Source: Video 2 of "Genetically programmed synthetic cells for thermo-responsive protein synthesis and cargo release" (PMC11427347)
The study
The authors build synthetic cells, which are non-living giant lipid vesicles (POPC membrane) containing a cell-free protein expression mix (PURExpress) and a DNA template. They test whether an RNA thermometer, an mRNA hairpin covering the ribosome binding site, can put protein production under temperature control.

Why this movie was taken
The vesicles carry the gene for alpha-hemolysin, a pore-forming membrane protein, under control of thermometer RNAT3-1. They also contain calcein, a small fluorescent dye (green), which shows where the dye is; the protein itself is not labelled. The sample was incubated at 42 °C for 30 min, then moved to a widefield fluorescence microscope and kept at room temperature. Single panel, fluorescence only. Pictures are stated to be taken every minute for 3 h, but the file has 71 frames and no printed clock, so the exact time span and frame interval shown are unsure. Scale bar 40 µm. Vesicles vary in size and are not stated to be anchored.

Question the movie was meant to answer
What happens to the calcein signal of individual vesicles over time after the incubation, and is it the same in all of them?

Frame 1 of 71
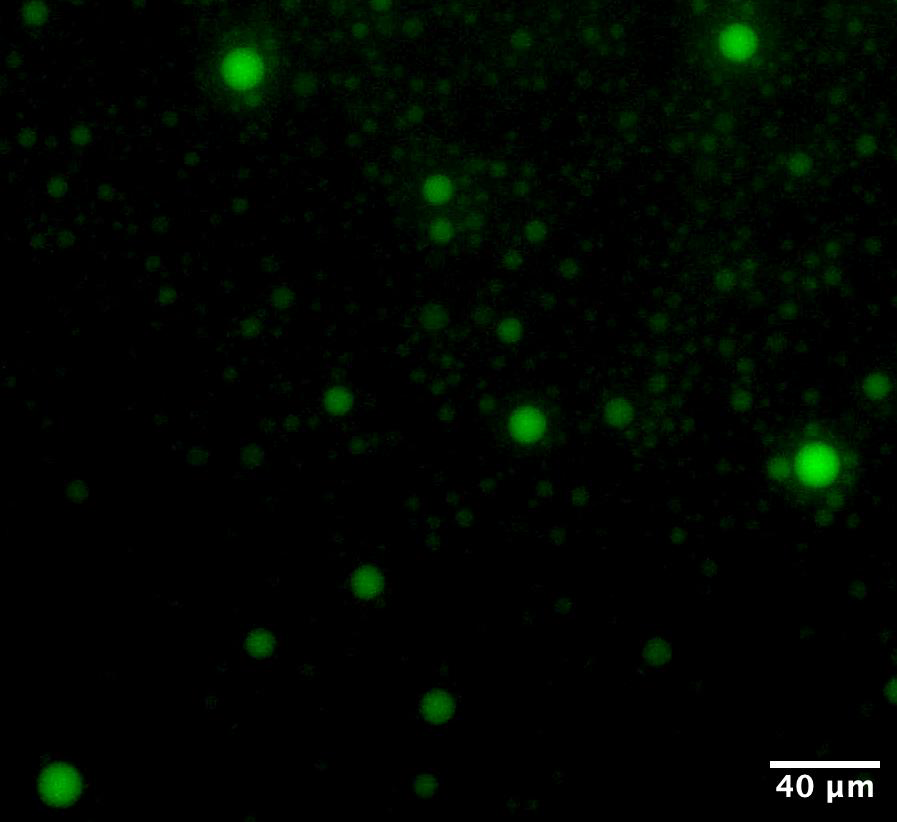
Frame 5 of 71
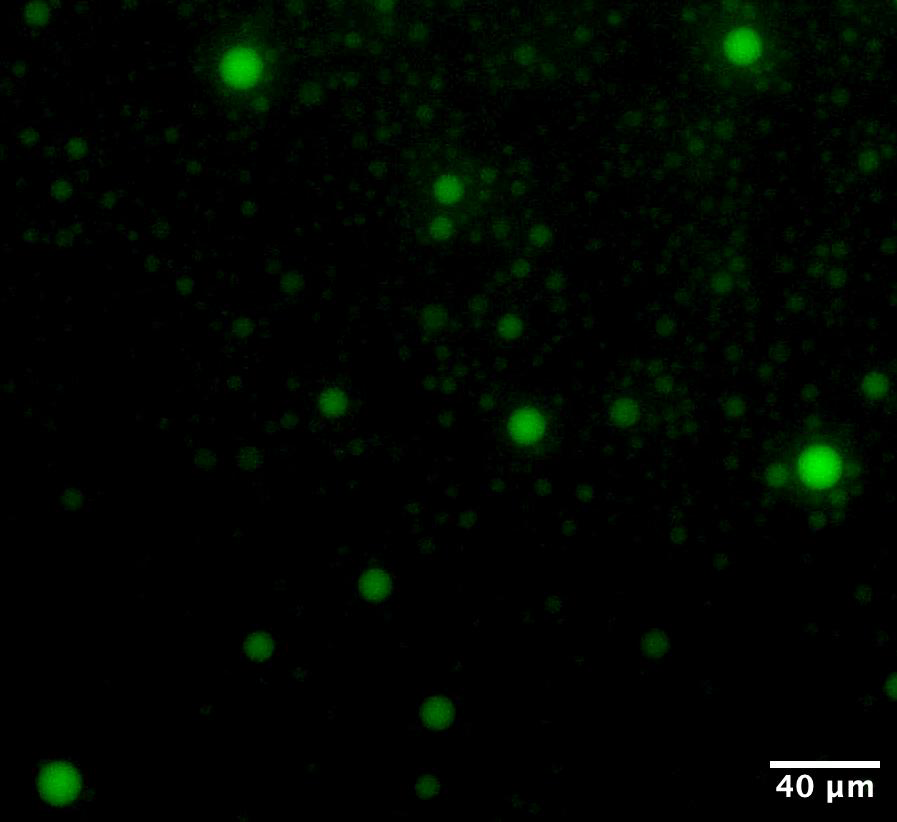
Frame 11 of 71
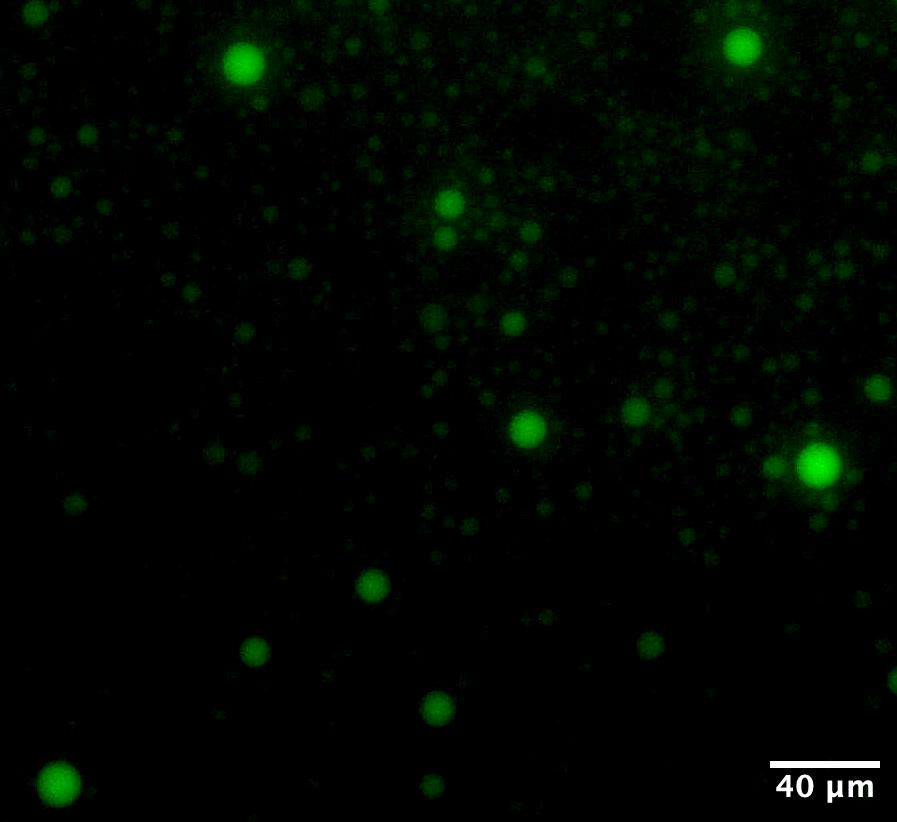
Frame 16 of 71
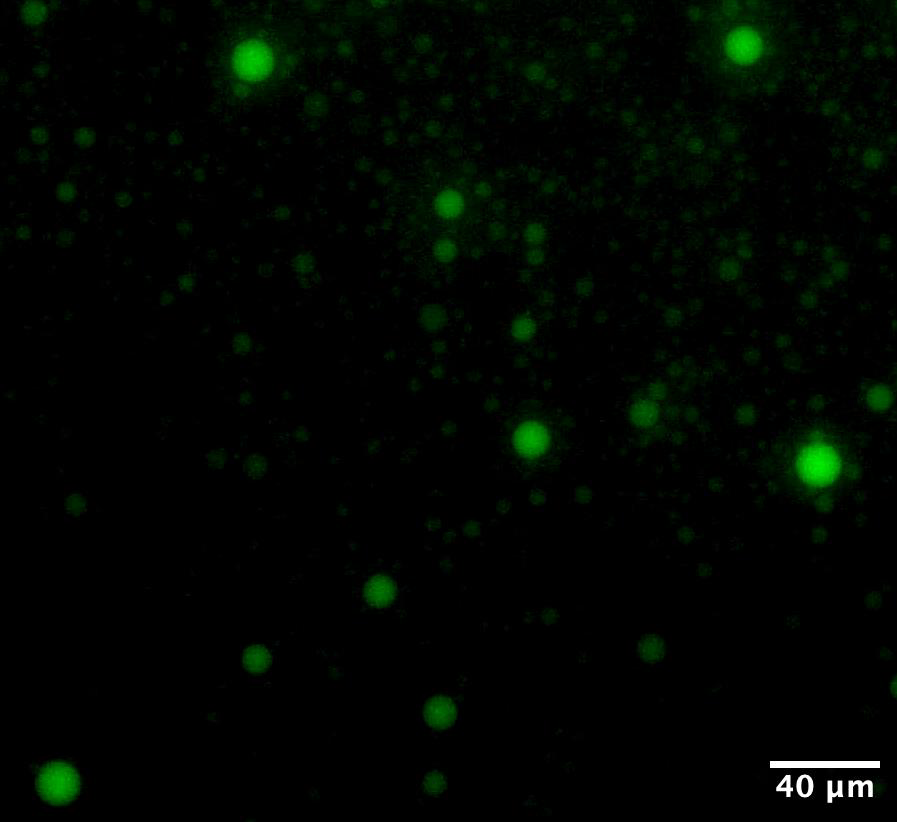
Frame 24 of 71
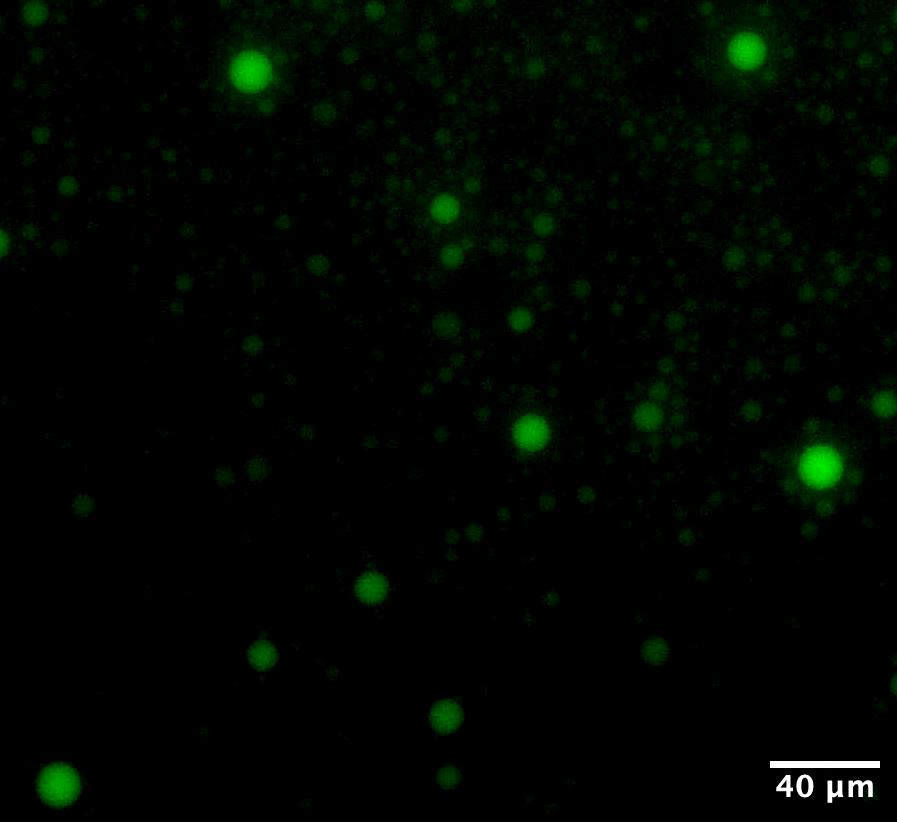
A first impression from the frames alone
Calcein release is nearly all-or-none: long retention, then loss within a frame or two, beside full neighbours. Frames: vesicles keep a steady signal for tens of frames, then vanish while similar vesicles remain; no trackable one fades progressively over many frames and none visibly swells. Established: alpha-hemolysin pores pass calcein but not ribosomes or DNA, so gradual pore accumulation should give graded leakage in at least some vesicles. Inference: a threshold process (cooperative pore assembly, or osmotic bursting once pores let small solutes exchange) or spontaneous rupture. The notes report similar abrupt losses in a companion movie without hemolysin, so the release step may be membrane failure rather than steady pore flux. A vesicle counted as releasing cargo may really have been destroyed.

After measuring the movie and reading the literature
Vesicles keep dye, then empty within two frames
In this movie 6 of 16 bright vesicles lost nearly all visible dye within one or two frames, most after a long steady wait, while the others stayed full; whether pores or membrane failure emptied these six cannot be seen here, though the paper shows three example vesicles surviving such a loss.

The cause of the losses cannot be tested in this movie: it has no membrane channel, and no matched vesicles without the pore gene are supplied. The one available comparison speaks against a hemolysin-only reading. In the hemolysin-free 42 °C dGFP movie bright vesicles also vanish abruptly, 10 in 194 ten-minute intervals, a rate indistinguishable from the 6 in 905 vesicle-frames here (p = 0.60 at one minute per frame). That sample was hot throughout, tethered and carried another cargo, so the comparison is only a warning.

What is seen: of 16 bright vesicles, 10 keep their dye to the last frame and 6 lose it at six different times. Four of the six drop in a single step; two show one intermediate frame, a round centred dim disk. While one empties, the other bright vesicles change by a median within 2%. Before the drop, four of the six are followed for 27-67 frames and fade no faster than vesicles that never release. One was followed for only eight frames. One, beside the brightest vesicle, dims about 1% per frame first, either a halo effect or a slow leak, so the reader's statement that none fades progressively holds for five of six. None of four measured vesicles swells. Black is clipped, so 'all-or-none' is an upper bound on sharpness, and 117 of 134 vesicles were too dim to judge.

What is inferred: a long flat wait followed by a drop fits a switch-like onset better than steady pore build-up. The reader further suspected that vesicles are destroyed. The paper's Fig. 3b shows three of three example vesicles still present in phase contrast after losing fluorescence, and release lasting up to 10 minutes at 42 °C in 112 vesicles. That favours pores, at about 60%, but three chosen examples do not settle every event, and membrane failure keeps about 30%. A dim disk does not decide it, because one hemolysin-free vesicle passes through the same stage. Nor does the flow figure, which is normalised and gives no survivor counts; its calcein peak lies between empty and full.

The paper already calls release binary, plots its duration and argues against bursting. Waiting followed by single-step release is known for another pore-forming toxin on single liposomes. What remains is small: the flat wait in four of six, and the similar unexplained loss without hemolysin. Phase contrast for every event beside matched plasmid-free vesicles would decide it.

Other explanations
1. Membrane failure (burst or transient large pore), about 30% as the main cause of these 6 losses, and likely for some. For: similar loss rate without hemolysin (10 of 194 intervals; p = 0.60), including one with a dim disk; the authors' own no-plasmid control has a 'basal level' of release, value not in the text. Against: no swelling in 4 measured; 3 of 3 surviving examples in Fig. 3b. The comparison is weak: that sample was hot throughout, tethered, with another cargo, and loss there could include detachment.
2. Movement out of view or focus, about 5%. Against: last-3-frame shifts 2-6 px, radius constant.
3. Bleaching, focus, scaling or compression, about 2%. Against: other bright vesicles change by a median within 2% at each loss.
4. Graded slow leakage in all vesicles, about 3%. Against: 9 of 10 kept and 5 of 6 lost vesicles fade under 0.2% per frame. For: R at about 1.0% per frame and kept (618,412) at 0.32%. A leak hidden in the common fade, or in dim vesicles, cannot be excluded.

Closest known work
Nearest: PMC11427347 (source, opened): same movie, binary release over minutes, surviving examples. Left over: the flat wait in 4 of 6 vesicles, and the similar loss rate without hemolysin.

PMC9457685 (opened, passages): perfringolysin O on single dye-loaded liposomes; a variable wait then single-step release in most, with none, gradual or multi-step in others. Differs: small liposomes, another toxin added from outside.

PMC12415194 (opened, passages): all-or-none and graded leakage as a continuum for antimicrobial peptides; differs in agent and in using small-vesicle populations.

PMC4197780 (not opened, search text only): swell-burst cycles with transient pores in giant vesicles; no swelling was seen here.

PMC8188222 (not opened, search text only): giant-vesicle pores that reseal, persist or end in partial bursting after electric pulses or detergent.

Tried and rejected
- Shell test by neighbours entering the vacated area: uninformative.
- Ghost at upper right: not beyond the random-position null, 17% as high.
- Swelling before loss: none in 4 measured; one shrinks about 3%.
- Individual slow fading: R stands out at about 1.0% per frame, confounded by a neighbour's halo. This corrects my first draft, which said every lost vesicle was flat.
- Dim disk as proof of pores: fails, it also occurs without hemolysin.
- Flow cytometry as proof that vesicles survive: weakened, no counts.
- Diffusion as a clock: only weakly favours about 1 min.
- Edge and crowded tracks discarded. First script returned nothing.
- Nine searches found no open paper with single giant-vesicle hemolysin traces.

